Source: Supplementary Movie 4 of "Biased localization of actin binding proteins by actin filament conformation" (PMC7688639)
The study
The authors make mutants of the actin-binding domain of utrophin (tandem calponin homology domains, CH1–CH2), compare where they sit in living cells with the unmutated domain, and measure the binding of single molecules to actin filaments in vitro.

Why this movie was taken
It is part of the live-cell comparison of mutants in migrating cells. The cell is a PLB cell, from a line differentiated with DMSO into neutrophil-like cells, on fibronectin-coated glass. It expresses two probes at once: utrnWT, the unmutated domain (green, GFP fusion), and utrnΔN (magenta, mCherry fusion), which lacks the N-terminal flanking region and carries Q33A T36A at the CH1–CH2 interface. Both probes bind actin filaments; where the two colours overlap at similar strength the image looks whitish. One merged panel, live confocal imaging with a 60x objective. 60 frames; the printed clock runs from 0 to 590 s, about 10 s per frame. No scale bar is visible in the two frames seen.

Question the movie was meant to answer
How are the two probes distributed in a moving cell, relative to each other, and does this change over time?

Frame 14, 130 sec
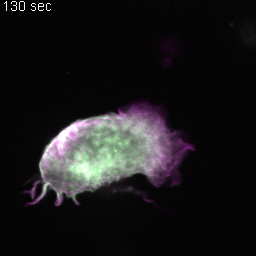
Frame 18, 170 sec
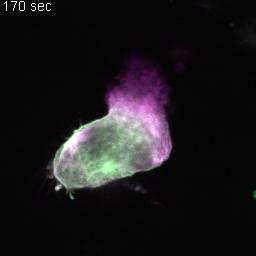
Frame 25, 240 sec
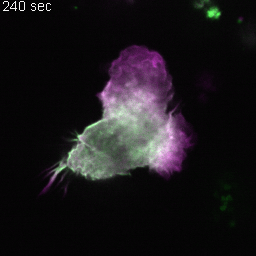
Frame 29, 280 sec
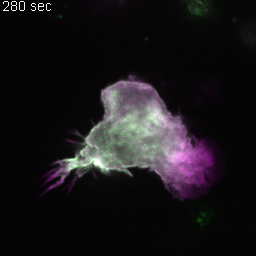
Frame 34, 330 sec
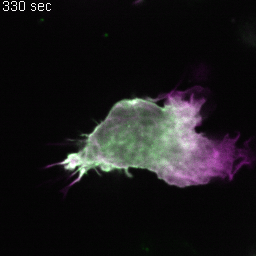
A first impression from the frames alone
A bright two-probe or utrnWT-rich actin patch often sits inside an edge before or as that edge starts to protrude. Seen: the right end is dim inside at 70 s and has a bright two-probe patch at 80 s, and protrusion is obvious there by 100 s. The right corner interior is mixed and bright at 200-210 s, before the new lamellipodium. The body patch that brightens at 380-400 s lies next to the flank that sprouts a small protrusion at 400 s. The utrnWT-rich zone at 500-530 s lies next to the flank that becomes the front from 550 s. Counterexample: the patch at 150-170 s near the lower edge gives no protrusion. Inference: basal actin patches or waves may prime a cortex-lined edge when they reach it. utrnΔN enrichment would then mark the outcome and the patch the predecessor. The patch could also be cortex gathered by contraction, or a chance neighbour, because only a few events are available.

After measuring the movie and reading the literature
Inner actin often brightens before edges push out
In one crawling neutrophil-like cell, actin just inside a still stretch of edge brightened before that stretch pushed out in 7 of 8 counted events, but only 3 of 23 bright patches appearing beside still edges were followed by a push, about the chance rate.

A crawling neutrophil must repeatedly choose which part of its edge becomes the next front. The first reader proposed that bright actin patches sit inside an edge before it protrudes and may prime it. The forward test speaks against priming as a rule: of 23 patches that lit up beside still edges, 3 (13%) were followed by an advance, against 10% at matched sites. The test is small and conservative, but it is null. Tests of cause need WAVE, Rac or myosin reporters and more cells, and cannot be run here.

Looking back from the edge, the observation largely holds in this one cell. I tracked the outline, took stretches still for 30 s, and asked whether actin inside foretold an advance. Away from moving edges, AUC was 0.72 for utrnWT and 0.81 for utrnΔN, outside a rotation null and not explained by cell direction. At fixed pixels utrnWT rose from 0.99 to 1.37 of the cell mean in the minute before onset, while still edges stayed flat. All 8 onset clusters lay above the median of same-frame still edges; 7 of 8 showed a clear prior rise, and one brightened mainly after moving. Kymographs show the reader's cases: at the left flank brightness doubles by 390 s with the edge still and protrusion starts at 400 s; later a patch creeps outward for a minute before the edge moves at 550 s. The lower patch at 160 s leads to nothing.

Other results narrow the reading. A green excess points the wrong way (AUC 0.34). Actin deeper in the cell predicts as well as the near-edge band. Three of the named edges had just drawn back, and utrnWT brightness correlates with past retraction, so contraction or thickening remains a serious rival. In the other PLB movies two of three cells had the opposite utrnWT sign, though with few onsets and different optical sections.

The likeliest reading, at about even odds, is ventral actin assembly beneath the edge; cause and mechanism are untested. The source paper, including Fig. 1e,f, uses this experiment only for front-rear probe distribution. The biology is familiar: the nearest paper opened, on HL-60 cells, describes outward ventral WAVE-complex waves and reinterprets them as sheet edges, and reviews say that ventral waves cause protrusion on reaching the edge and that neutrophil Hem-1 waves correlate with it. What is new is only one cell's count and the contrast between 7 of 8 looking back and 3 of 23 looking forward. I rate it as an ordinary new case of modest interest.

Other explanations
1. Footprint of a sheet already forming, that is, the first stage of the protrusion (about 0.2). FOR: in HL-60 cells ventral waves were reinterpreted as edges of lamellar sheets; utrnΔN is the better predictor. AGAINST: case D sits inside a still edge for about a minute.
2. Retraction or contraction gathers or thickens actin, or focus shifts, and protrusion follows later (about 0.2). FOR: A, B and C drew back about 9-14 px in the preceding minute; utrnWT correlates with past retraction (0.31); onset sites start dimmer in utrnWT than still edges. AGAINST: A and C jump within 10-20 s after the edge had stopped, and D had no prior retraction. Myosin and thickness were not imaged.
3. Chance or a broad bright front half (about 0.1). FOR: one cell, 8 clusters, null patch-centred test, deep utrnWT equally predictive. AGAINST: outside the rotation null; 8 of 8 clusters above median.

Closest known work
Nearest: PMC5614560 (opened by keyword), HL-60 cells. It describes Weiner 2007 WAVE-complex waves that start in the cell body and advance outward along the ventral surface, reinterprets them as edges of lamellar sheets, and links pseudopods to direction changes. Same: cell type and outward actin activity. Differs: reporters and imaging.
PMC12380181 (opened by keyword): review; ventral waves cause protrusion as they reach the edge, including in neutrophils.
PMC10332813 (opened by keyword): review; neutrophil Hem-1 waves correlate with edge protrusion.
PMC6413885 (opened by keyword): Dictyostelium waves and protrusion types. PMC9092214 (opened by keyword): actin waves in neutrophil-like cells.
Weiner 2007 itself was not found in two searches and not read.
Left as new: only the count in one PLB cell with two utrophin probes, and the contrast between looking back from onsets (7 of 8) and forward from patches (3 of 23).

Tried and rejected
Splicing or drift: no sign. utrnWT-rich composition as predictor: AUC 0.34, wrong direction. All-edge utrnWT at +10 to +30 s: null; the effect appears at +40-50 s or with still-edge selection. Cell direction as confound: AUC 0.61-0.62, within null; adding it does not remove the effect. First patch-centred score (27 of 62 followed by ≥8 px advance, controls 22%) set aside because many patches lay by edges already moving (mean prior motion +1.9 px); limited to still edges it was null. Replication in Movies 2 and 7: inconclusive, with opposite utrnWT sign in two of three cells.

